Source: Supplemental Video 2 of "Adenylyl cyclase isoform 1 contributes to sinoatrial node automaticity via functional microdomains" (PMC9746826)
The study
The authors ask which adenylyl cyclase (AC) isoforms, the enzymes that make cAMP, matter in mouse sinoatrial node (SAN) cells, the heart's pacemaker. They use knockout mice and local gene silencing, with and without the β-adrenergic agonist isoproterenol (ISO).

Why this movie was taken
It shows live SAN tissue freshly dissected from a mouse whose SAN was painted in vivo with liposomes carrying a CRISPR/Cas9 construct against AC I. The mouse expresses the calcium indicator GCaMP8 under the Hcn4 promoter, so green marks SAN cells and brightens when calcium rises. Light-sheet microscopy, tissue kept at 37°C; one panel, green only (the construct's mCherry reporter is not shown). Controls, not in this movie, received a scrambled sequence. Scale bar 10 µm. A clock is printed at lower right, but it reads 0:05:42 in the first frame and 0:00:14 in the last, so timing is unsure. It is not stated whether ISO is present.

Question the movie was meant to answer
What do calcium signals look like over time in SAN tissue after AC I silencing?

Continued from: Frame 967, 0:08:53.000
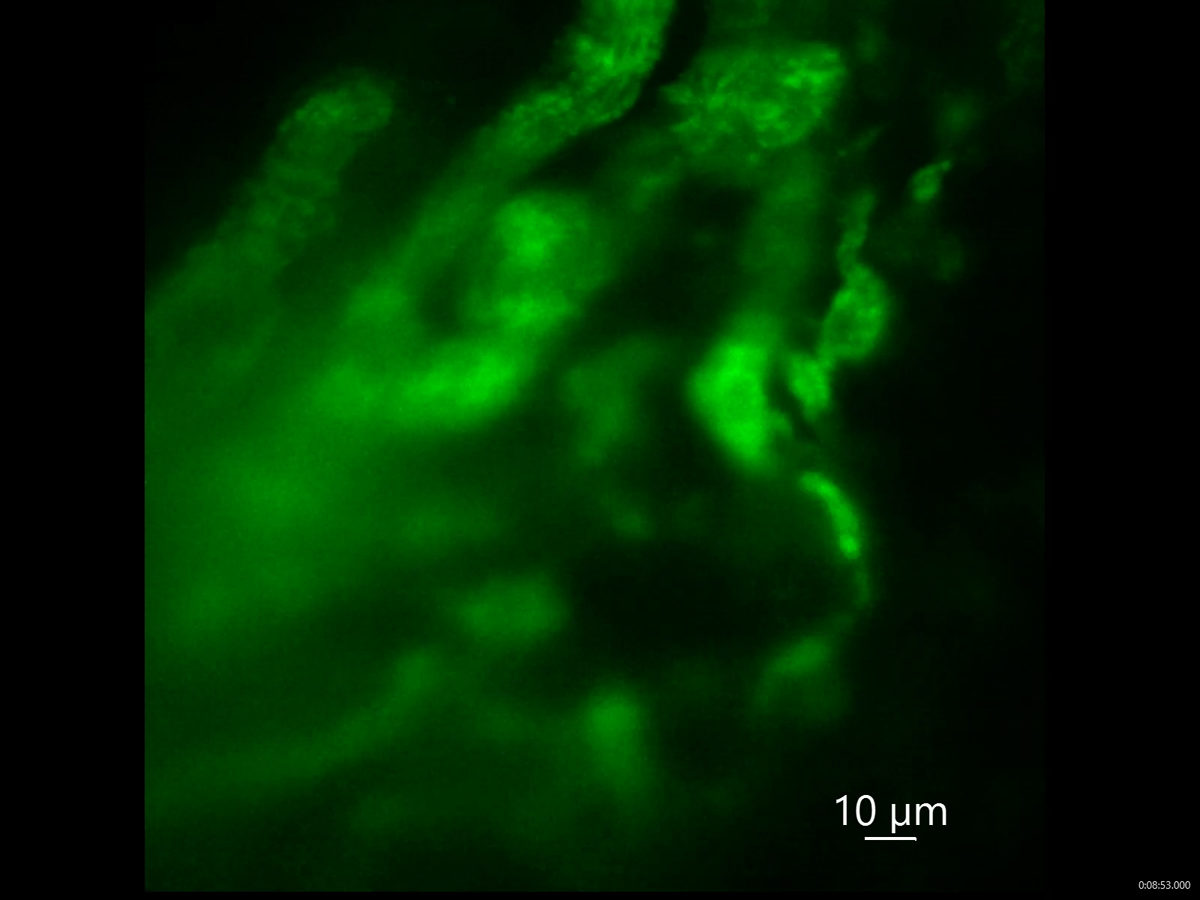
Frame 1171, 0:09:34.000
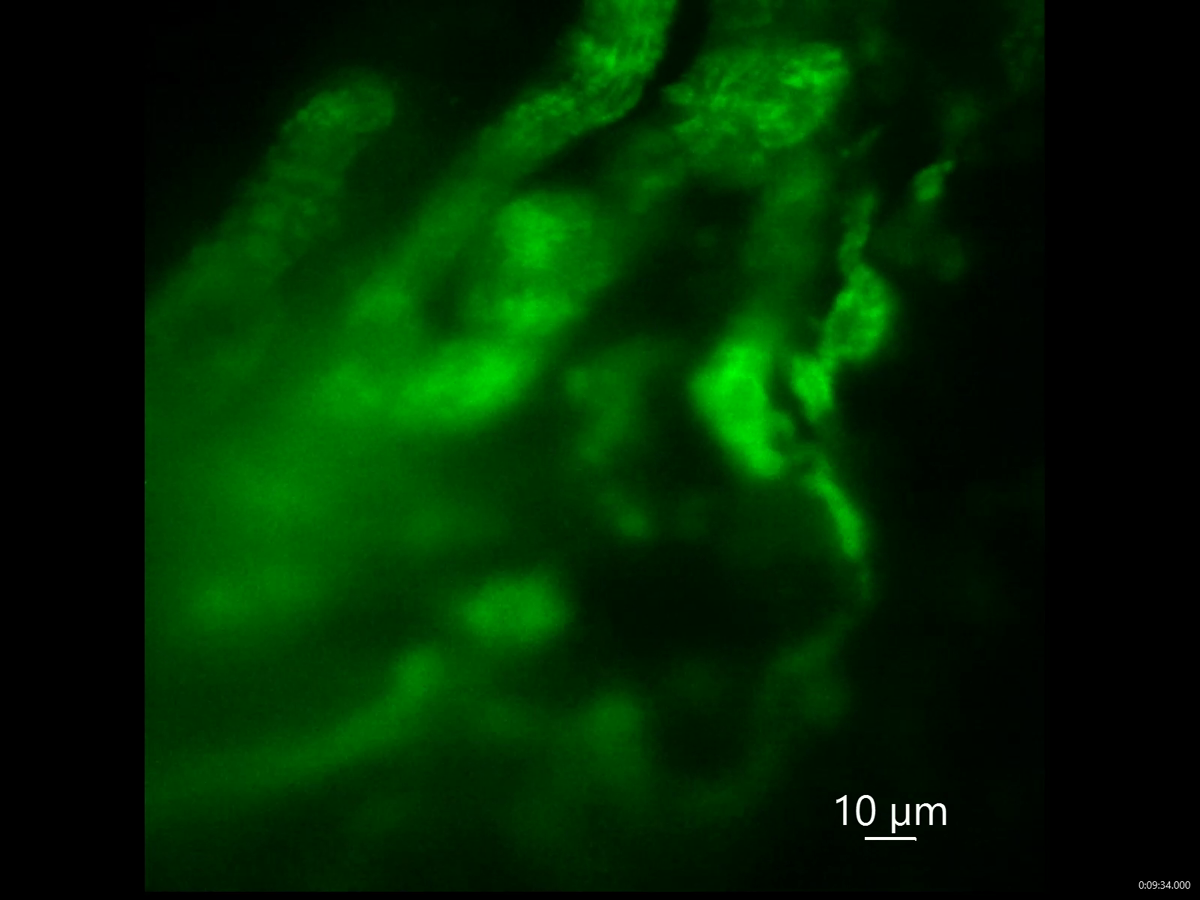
The compact cell has gone through a third long calcium elevation, and calcium also spreads within the crescent-shaped cell. From about 9:02 the compact cell's GCaMP8 signal rises at its upper end, fills the cell within about three nominal seconds and clears after about fifteen of saturation. This comes about 101 nominal seconds after its previous elevation. Its outline stays put, so a slow, regenerative store wave with a sustained phase is likely.

In the crescent-shaped cell, between the large strands and the compact cell, signal starts as a spot at the lower end, moves toward the upper end and out along the side arm over about two nominal seconds, then fades, once near 9:03 and again near 9:29. That is roughly 10 µm per nominal second and suggests release triggering release at neighbouring sites, although the true speed depends on a doubtful clock. The strand above the compact cell brightens at its upper end just after the second wave, so not every strand is steady.

The oval cell and thin strand go low together and rise again after about six nominal seconds, while the lower-edge body keeps its roughly 3.7 second rhythm, again suggesting little coupling. Whether AC I loss favours such local waves needs the control.

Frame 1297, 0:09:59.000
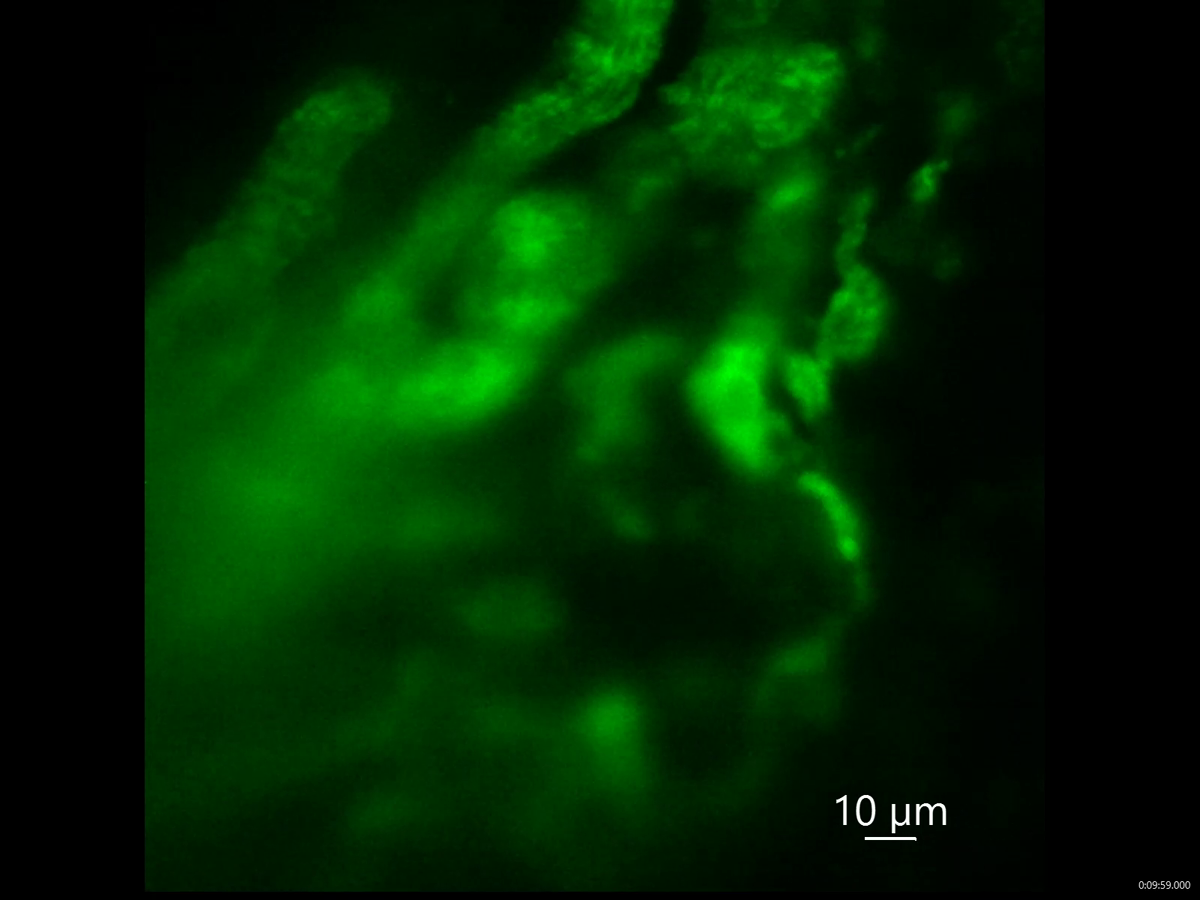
The crescent-shaped cell releases calcium twice in this interval, from different places, so its waves do not follow one fixed path. At about 9:38 GCaMP8 signal ignites in a spot at its lower end, grows over the lower part of the cell within about one nominal second and fades without reaching the side arm. At about 9:58 signal starts instead in the middle and upper part and reaches the side arm one nominal second later, when the strand above the compact cell also begins to light at its upper end. Several release sites, with stores that refill unevenly, could explain why one wave stops and the other travels; overlapping small cells could look the same. The faint spot below the crescent brightens on the lower-edge body's rhythm, so it probably does not start these waves.

The blurred tissue above the oval cell peaks clearly at about 9:52, one nominal second after one joint peak of the oval cell and thin strand and five before the next. The lower-edge body and curved process peak once before and once after that next peak, about four nominal seconds apart, favouring little coupling; slight edge displacement may contribute to their gain. Cycling shows no visible rundown, but AC I's role remains unresolved.

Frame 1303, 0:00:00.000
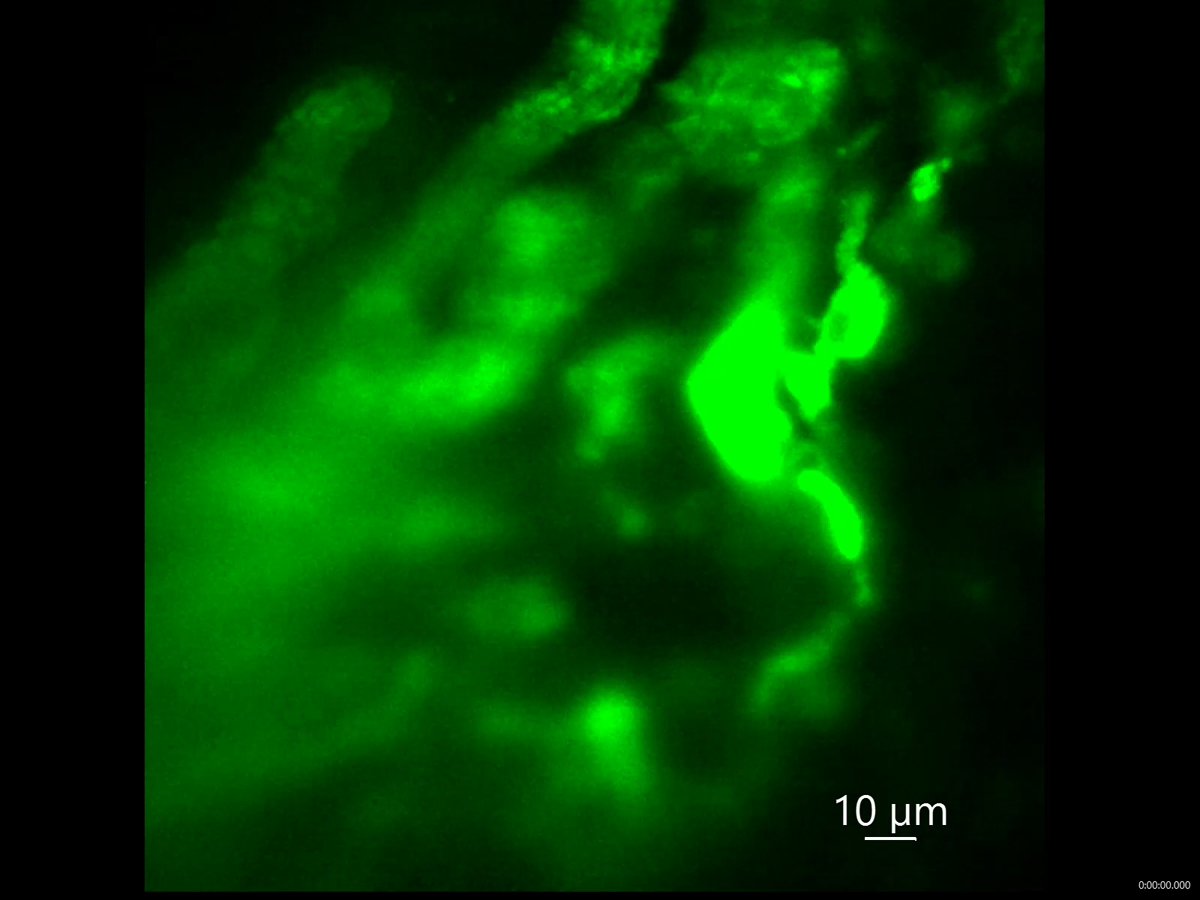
Nearly the whole tissue is brighter than an instant ago, with the largest gains in the compact cell and the chain of small cells along the tissue edge. GCaMP8 signal roughly doubles in the rounder edge body, the short curved process and the lower-edge body, and saturates across the compact cell. It also rises by about 10 to 25 percent in the upper strands, about 40 percent in the broad textured cell and about 45 percent in the deep diffuse tissue, and even dark areas gain.

The clock passes from 9:59 to 0:00, so this is probably a jump to the start of the same recording rather than a sudden event. A less bleached indicator, or a response to the light coming on, can explain the shared gain. The uneven extra gain in the small cells and compact cell may be raised calcium, and the compact cell could be in one of its long elevations, but a single image cannot separate these from faster-bleaching indicator or scattered light. A small darker patch in the rounder body may be an organelle that excludes the indicator.

The chain-like shape leaves open whether these edge cells are pacemaker cells, neurons or interstitial cells. The step cannot be tied to AC I loss.

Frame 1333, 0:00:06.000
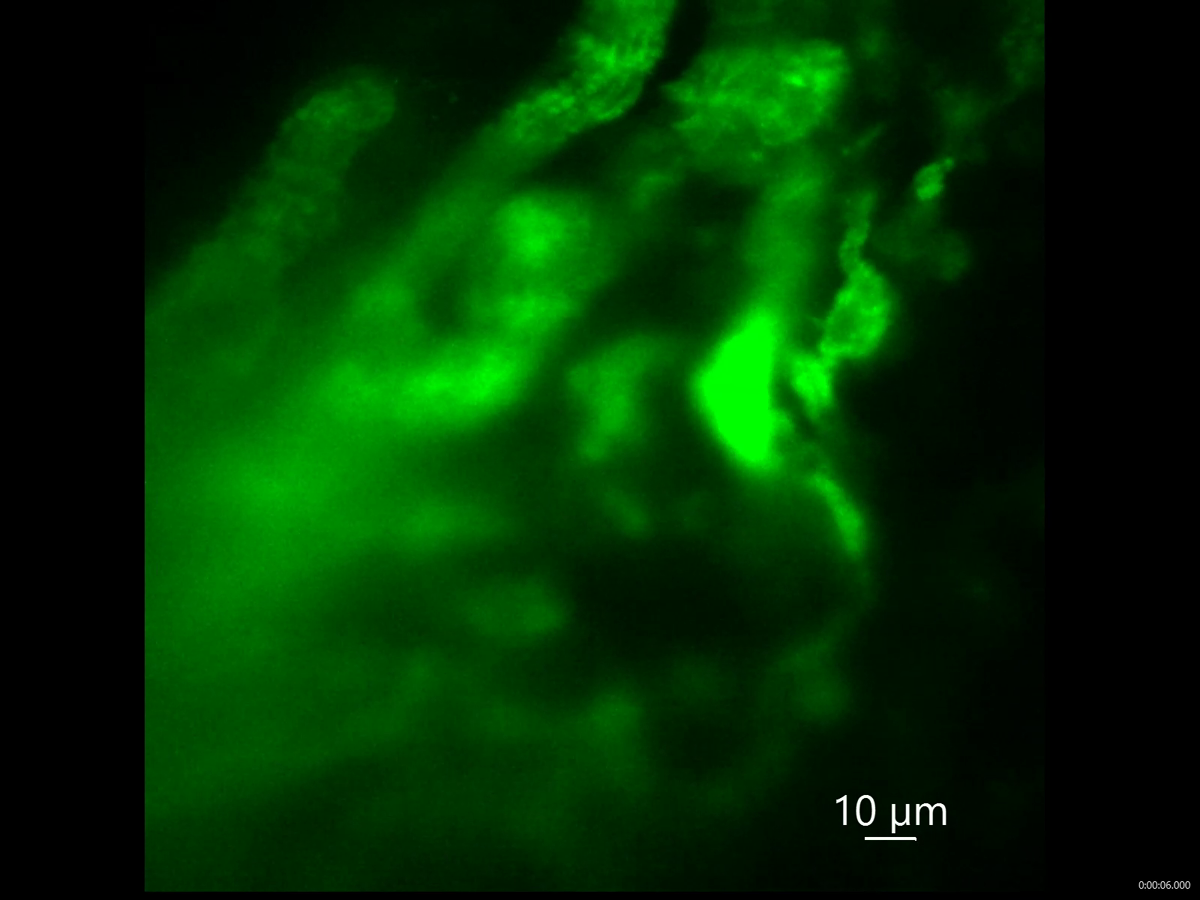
The whole tissue is dimming after the bright start, most in the small cells along the edge and the compact cell, while the rhythmic cells keep cycling. GCaMP8 signal falls over six nominal seconds by about 30 percent in the rounder edge body, about 15 in its neighbour and about 5 in the upper strands, and the compact cell's saturated area halves. A fall shared by all structures fits early photobleaching or adaptation to the light; the larger fall in some cells suggests they are also clearing calcium, probably through SERCA, the exchanger and the plasma membrane calcium pump. The rounder body again shows a bright rim and a darker interior, probably a nucleus that largely excludes the indicator.

The short curved process rebounds at about four seconds together with the lower-edge body and the lower curved process, which were also bright at the start. Bleaching cannot produce a rebound, so this is a shared trigger, or contraction, on the 3.7 second rhythm. The oval cell and thin strand peak one second earlier, then fade, so the two groups remain out of step.

If the clock is right, the elevation may be a transient at recording onset. Its cause is unknown.

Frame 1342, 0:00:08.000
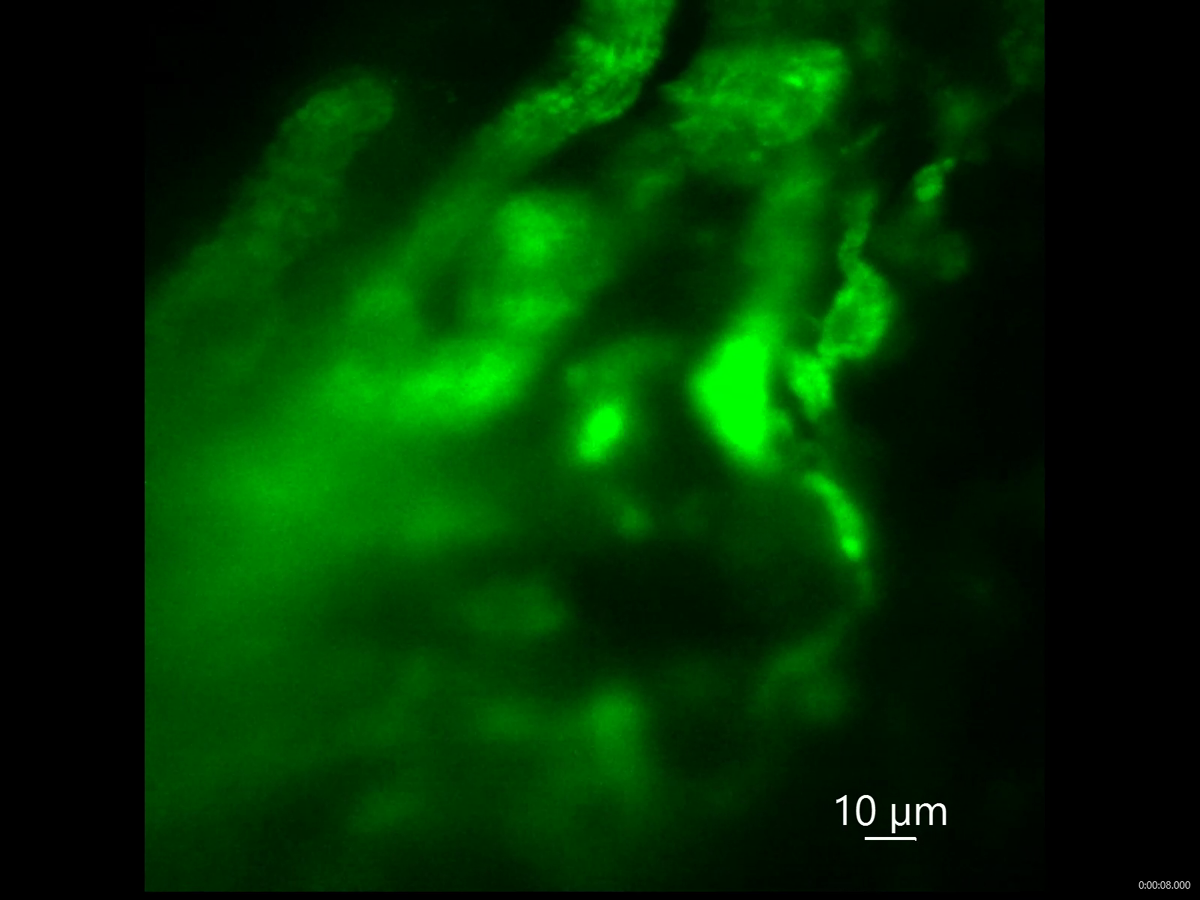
The crescent-shaped cell is again starting calcium release at its lower end. Within one nominal second GCaMP8 signal there goes from low to very bright across roughly 10 µm, while the upper end and side arm stay low; the faint spot just beneath brightens only slightly at the same time. The lower end has ignited many times before, but other episodes began in the upper part, so it is a favoured site rather than the only one, perhaps a cluster of ryanodine receptors on a refilled sarcoplasmic reticulum. A small overlapping cell could look the same. Spread has not yet followed, so this is an onset, not a wave.

The lower-edge body and short curved process brightened about one nominal second earlier and stay bright, three to four seconds after their last rise, fitting their rhythm; the lower curved process follows faintly. The oval cell stays low, so phases still differ. The compact cell continues to dim, its saturated area shrinking by about a third. AC I's contribution remains unresolved.

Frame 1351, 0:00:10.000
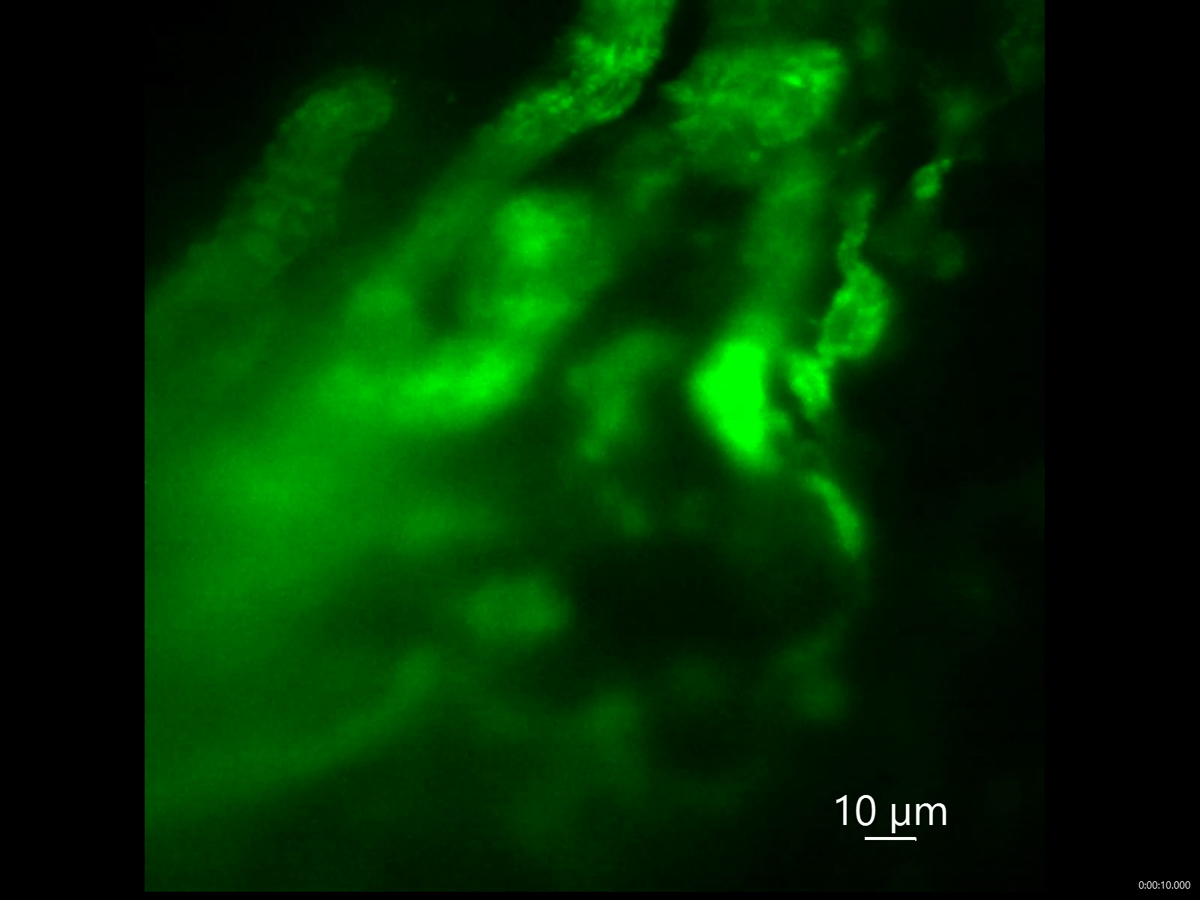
The crescent-shaped cell's release at its lower end has mostly died out locally instead of filling the cell. GCaMP8 signal there drops sharply within one nominal second and is low by the next; the middle of the cell gains almost nothing, and the side arm brightens only faintly. Calcium probably moved upward as a weak, fading wave at most, perhaps because sites farther along were still refractory or their stores only partly refilled. Full spread does not follow every release, unless sampling missed its peak.

The oval cell and thin strand, in contrast, rise together within one nominal second along all of the strand's roughly 60 µm in view, then lose most of that gain in the next. This is too fast for a wave at the crescent's speed and fits electrical triggering. Their previous peak was six seconds earlier, matching their slower rhythm. The lower-edge body and short curved process fade as the pair peaks, so the two groups still differ in phase.

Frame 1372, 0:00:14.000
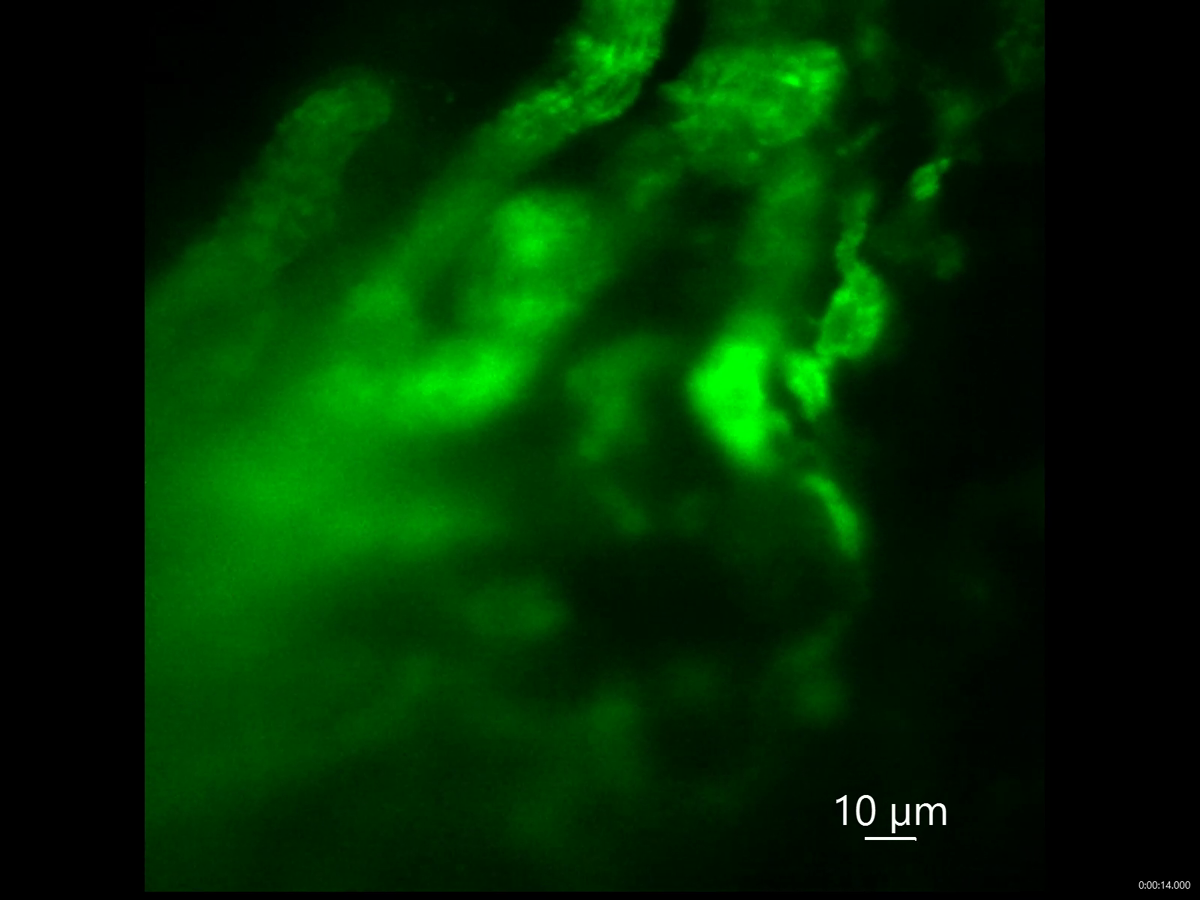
The small cells along the tissue edge have brightened together again. The lower-edge body, short curved process and lower curved process rise sharply in GCaMP8 within about one nominal second, about three seconds after their last peak, and are back to low signal two seconds later. The lower curved process sharpens at the peak, so contraction probably adds to its gain.

The oval cell and thin strand finish clearing calcium over the same period, the strand nearly vanishing, and do not join that peak, as expected of two groups with different rhythms. Blurred tissue above the pair brightens about three seconds after the pair's peak and stays raised; its timing has been irregular. The crescent-shaped cell does not reignite, consistent with stores refilling. The compact cell's saturated core shrinks and breaks up as its slow dimming continues, much as at the end of its earlier long elevations, though bleaching may contribute.

Calcium cycling thus persists after AC I silencing of unknown extent, with separate rhythms in neighbouring groups. Sparse sampling and no control leave AC I's effect on rate or synchrony unresolved.

